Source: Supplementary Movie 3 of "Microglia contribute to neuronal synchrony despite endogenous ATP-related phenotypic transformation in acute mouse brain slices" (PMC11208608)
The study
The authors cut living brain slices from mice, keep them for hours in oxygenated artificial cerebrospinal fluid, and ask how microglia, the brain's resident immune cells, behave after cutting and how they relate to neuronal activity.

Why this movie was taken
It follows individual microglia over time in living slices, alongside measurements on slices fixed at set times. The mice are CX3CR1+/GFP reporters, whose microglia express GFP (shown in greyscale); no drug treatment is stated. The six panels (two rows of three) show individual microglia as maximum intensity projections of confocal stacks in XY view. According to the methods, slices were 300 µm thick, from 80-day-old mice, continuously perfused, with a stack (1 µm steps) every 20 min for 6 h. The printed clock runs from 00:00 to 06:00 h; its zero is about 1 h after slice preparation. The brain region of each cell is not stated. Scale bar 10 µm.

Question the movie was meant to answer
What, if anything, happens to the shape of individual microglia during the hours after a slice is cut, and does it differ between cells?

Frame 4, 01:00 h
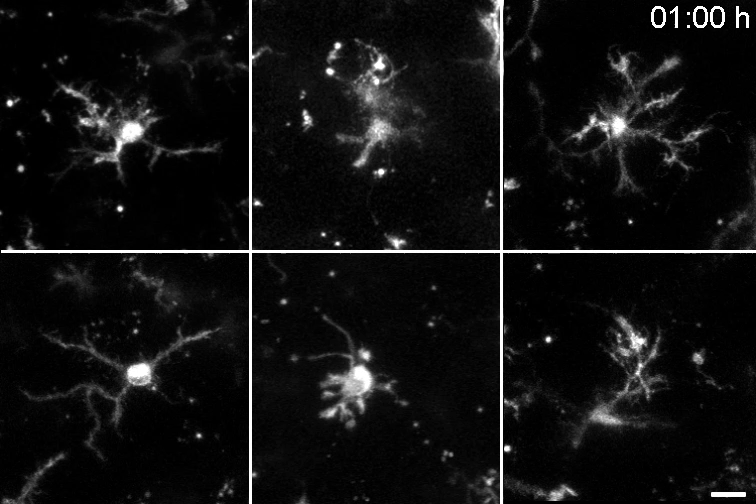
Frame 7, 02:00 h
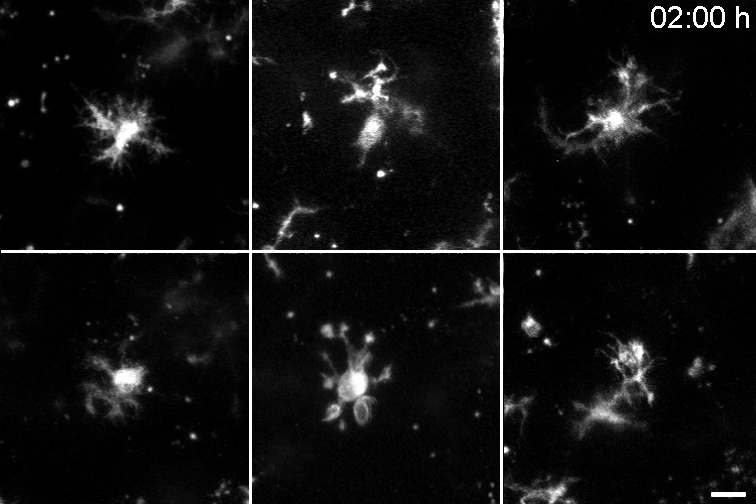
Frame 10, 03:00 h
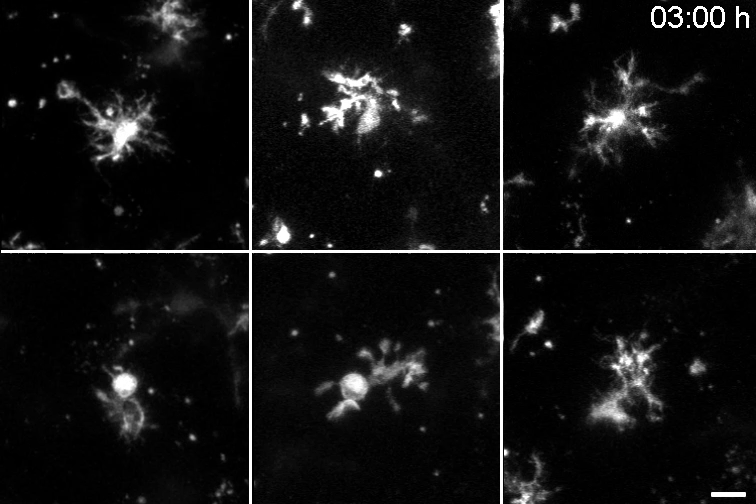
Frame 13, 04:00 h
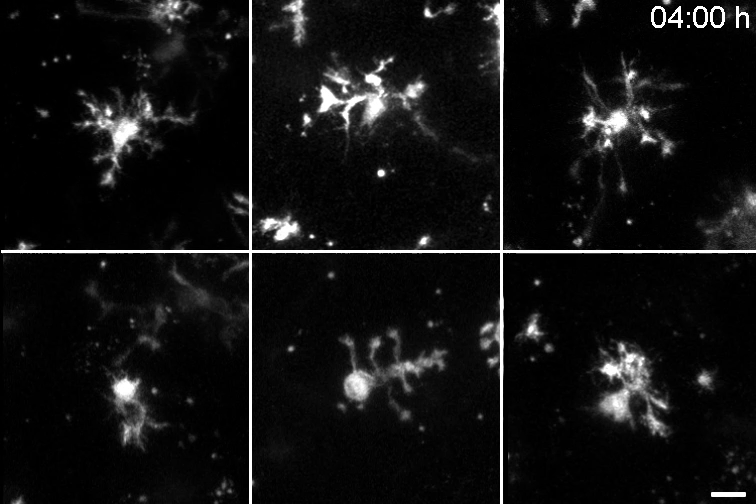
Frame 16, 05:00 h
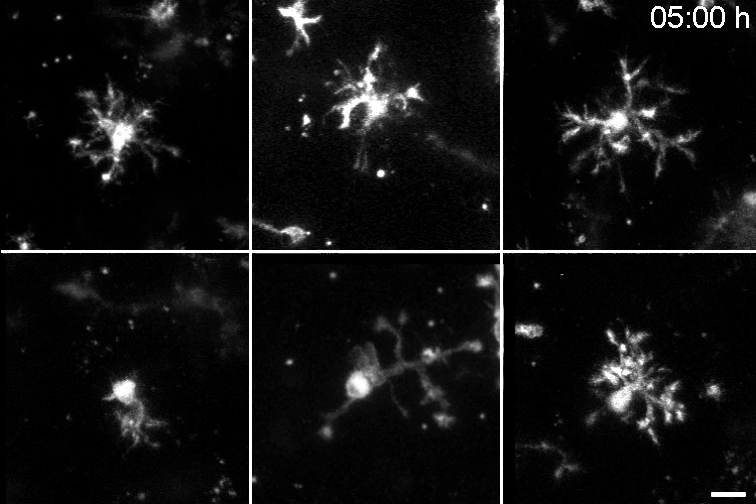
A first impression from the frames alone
Cells keep distinct protrusion styles for hours: bulb-ended stalks in one, spiky fringes in others. Seen: after collapse, the lower middle cell repeatedly builds smooth stalks with swollen tips and shows little fine fringe, while the upper left and upper right cells repeatedly carry many thin spikes. Individual arms turn over but the style persists. Established: work on microglia links raised cAMP to loss of large processes with growth of fine filopodia, and bulbous tips are described in processes responding to injury signals. Inference: the cells may be in different signalling states, set by depth, local cues or prior history, rather than at different points on one shared course. This would answer the between-cell question in terms of mechanism, not only timing.

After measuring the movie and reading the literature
One slice microglia stays bulb-tipped, another stays spiky
In living mouse brain slices, one of six filmed microglia kept remaking arms with swollen or cup-shaped ends for about five hours and one other kept a spiky fringe, but the remaining four did not sort into these two styles, and the cause was not tested.

After a brain slice is cut, microglia pull in their long branches and send out new protrusions. The first reader proposed that cells do this in lasting, different styles reflecting different signalling states. The cause cannot be tested here: the movie gives flat projections of six chosen cells, without depth, sensors or drugs.

What is seen is narrower than the claim. One of six cells, lower middle, keeps making arms with swollen ends from frame 4 to 19, several of them cups or rings. One of six, upper left, carries a dense spiky fringe from about frame 5, though it gains ring-ended or blunt arms from frame 10. These two differ consistently after blur matching: blobness 0.186 then 0.174 against 0.128 then 0.144, with a weaker tip-size measure agreeing (0.80, 0.78 against 0.59, 0.65). Blur is unlikely to be the whole answer, since the lower middle panel showed fine texture in frame 1, before collapse (0.35).

The other four do not form two groups. The upper right cell, named as spiky, is nearly as coarse as the lower middle (0.277 against 0.272), and the upper middle is nearly as blobby (0.169). Several measures go against the reading: spike-end density does not separate the styles, nor did a first tip/neck ratio, and the visibly bulb-ended cell in Supplementary Movie 1 scored only 0.149. The lower right cell looks spiky then blunt, but its scores are flat. Each cell is its own panel, so a steady score may partly reflect optics and display scaling.

Bulb ends recur by eye in one of four other movies opened: Movie 1, where they lie just below the cut surface. In Movie 7, control processes form blobs at ATP surges. Three edge neighbours resemble their focal cells. These hints favour local cues acting on a graded range of shapes, but that is inference; a lasting cell state remains possible.

The paper cites this movie for rapid transformation and quantifies sphericity and endings. Fig 2a shows only the upper left cell, and Fig 1k shows the Movie 1 cell as translocation. Figs 3-8 were not opened as images. The nearest known work, PMC7250868, already describes cup-ended and filopodial protrusions in slice microglia by position and time after nerve injury. What is left as new is only persistence for about five hours in one cell. A fair test would score many cells, blinded, from unscaled stacks with depth recorded.

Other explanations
1. Cell-level signalling state, e.g. cAMP (about 15%). For: LM-UL difference lasts about 5 h despite arm turnover; no cell was measured to switch style. Against: one clear cell per style; UR does not match UL; neighbours resemble the focal cell; no sensor or drug.
2. Stages of one shared course (about 15%). For: UL and LR seem to gain blunt arms late. Against: LM is blunt from frame 4 without a fringe stage; no cell has a significant tip-scale trend (p 0.10 to 0.89).
3. Resolution, projection angle or display scaling (about 20% as main cause). For: LM panel is 18-22% blurrier, scaling differs, 20x NA 0.75 lens, style confounded with panel, weak repeat of the blobness score in Movie 1. Against: difference survives blur matching; LM showed fine processes in frames 1-2; stalks and cups are resolved by eye.

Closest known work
Nearest: PMC7250868 (opened). Two-photon imaging in spinal cord slices: activated microglia repeatedly extend processes ending in brief phagocytic cups, while stationary or attached microglia scan with filopodia, depending on position and time after nerve injury. Same: cup-ended versus filopodial protrusion in live slices. Differs: axotomy and shorter imaging. Left as new: one cell keeping cup or bulb ends for about 5 h after cutting (plus one similar cell by eye in Movie 1).
PMC11208608 (opened; source): same cells, population retraction and sphericity.
PMC5783715 (opened): THIK-1 block depolarises microglia and reduces ramification; nothing comparing tip styles in the passages read.
PMC10929239, PMC4634193, PMC12782555: opened; process motility, scanning or neuronal envelopment in slices, nothing on lasting tip styles in the passages read.
The cAMP-filopodia work the first reader alludes to was searched for and not returned; untested lead.

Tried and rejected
First segmentation fragmented cells; its tip/neck ratio and bulb fraction did not separate cells, while tip width tended higher in LM. A check failed (library argument). Skeleton-end density did not support more spikes in UL and UR. Pooling UL with UR as one spiky class was rejected. Measured drift in LR was looked for and not found. Blobness did not rank the Movie 1 bulb cell near LM. Depth, ATP and cAMP could not be tested.

